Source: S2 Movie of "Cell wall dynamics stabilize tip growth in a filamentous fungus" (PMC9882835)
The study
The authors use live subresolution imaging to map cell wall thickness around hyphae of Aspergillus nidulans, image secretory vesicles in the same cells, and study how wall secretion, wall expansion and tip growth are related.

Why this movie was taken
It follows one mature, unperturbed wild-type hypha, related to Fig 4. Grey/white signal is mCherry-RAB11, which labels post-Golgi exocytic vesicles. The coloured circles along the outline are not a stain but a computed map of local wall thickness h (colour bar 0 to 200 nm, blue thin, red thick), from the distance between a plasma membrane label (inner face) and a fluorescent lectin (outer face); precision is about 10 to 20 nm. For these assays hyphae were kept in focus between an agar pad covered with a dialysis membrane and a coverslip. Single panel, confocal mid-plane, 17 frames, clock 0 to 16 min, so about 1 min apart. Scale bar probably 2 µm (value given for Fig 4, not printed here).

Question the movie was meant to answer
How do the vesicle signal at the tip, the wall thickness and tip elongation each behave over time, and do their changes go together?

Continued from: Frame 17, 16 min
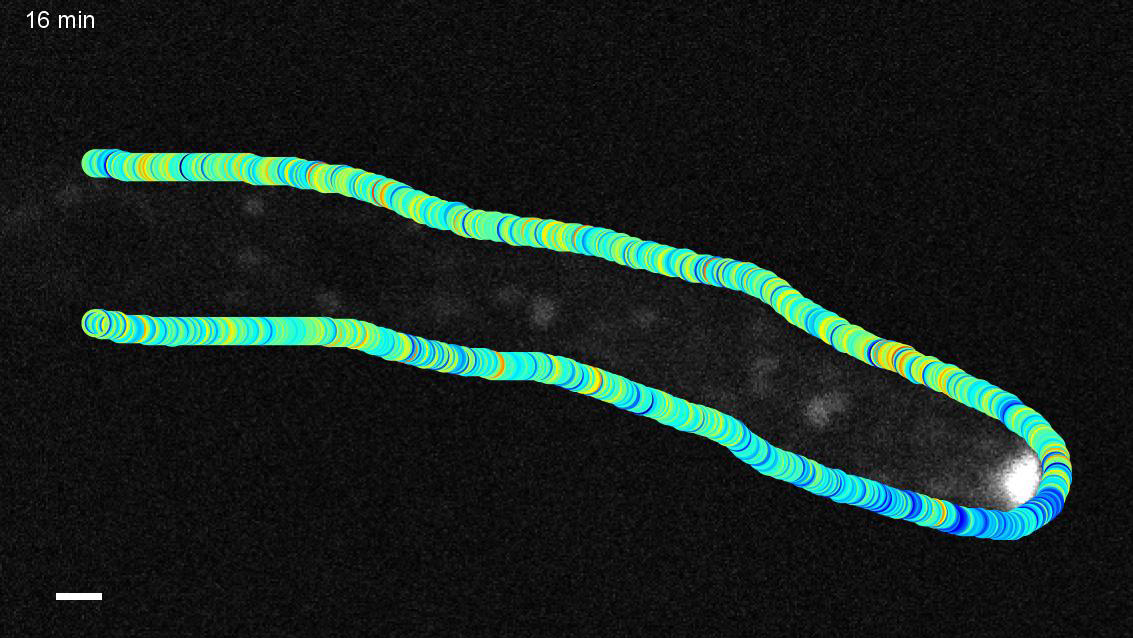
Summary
An *Aspergillus nidulans* hypha grows because turgor stretches the young apical wall while RAB11 vesicles, known from other work to carry membrane and wall-building enzymes (PMC5880334), supply new material there. This cell elongated throughout at about 0.7 scale-bar lengths per minute after drift, while its older bends stayed in place, so expansion was confined to the tip. The bar is probably 1 µm, giving about 0.7 µm per minute and a 3.5 µm wide shaft; 2 µm would make the shaft about 7 µm wide. The vesicle cap was far less steady. It spread to one flank at 4 min, split and lost about a third of its signal at 6 min, regathered off-centre at 7 to 8 min while still weak, and refilled by 10 to 11 min. The dome turned toward that side by 10 min and partly straightened by 13 min. The cap was weak again at 15 min and partly recovered at 16 min. The wall over the dome was usually about 75 to 86 nm, but only 62 to 70 nm at 4 to 6 and 15 to 16 min, while the shaft stayed near 84 to 89 nm. Supply and stretch therefore probably balance on average, with brief mismatches showing as swings in thickness.

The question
The movie answers partly. Elongation is nearly steady (0, 4, 10, 13 and 16 min), whereas the RAB11 cap and apical thickness both fluctuate, and mostly not together. The dome wall thinned by 4 min beside an undiminished cap, the cap fell only at 6 min, and the wall recovered at 7 to 8 min while the cap was still about a third down. Only at 15 min did both fall in the same minute. Over the 17 frames their rank correlation is weak (about 0.2), and tip speed shows no clear match with either. This does not exclude coupling over longer times or larger changes: in the companion benomyl movie, as the tip stops and bulges, much of its wall rises above 150 nm. One cell, one-minute sampling, saturated cap signal, wall markers covering the outermost cytoplasm, focus shifts and noisy thickness readings prevent a test of lag or cause.

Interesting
1. The vesicle cluster moved to one flank at 4 min and again at 7 to 8 min, and the tip axis swung toward that flank after each shift, most strongly by 10 min; at 12 min the cluster moved to the other side as the axis straightened. Off-centre delivery may steer growth, as vesicle-cluster shifts precede turns elsewhere in this species (PMC11288418). Confidence is moderate, since cluster position and axis are both tied to dome shape. Measuring cluster angle against later growth angle in many cells, or biasing exocytosis locally with light, would test this.

2. One shoulder of the dome, on the inside of the turn, read about 60 to 70 nm for much of the movie (4 to 8 and 12 to 16 min), often with the cluster beside it. Secretion sites may also soften or stretch wall fastest. Confidence is low, because the same shoulder stayed thin when the cluster moved away at 12 min and channel offset could add to the asymmetry. Repeating with the sample rotated, bead registration and electron microscopy would help.

3. The apical wall thinned before the cap dimmed in the first episode. Thin wall might draw on the vesicle pool by speeding fusion, emptying it before delivery catches up. Confidence is low, since the second episode showed no such lead and a focal shift could dim the cap. Fast z-stacks with calcium and exocyst reporters, combined with thickness maps in many cells, could test the order.

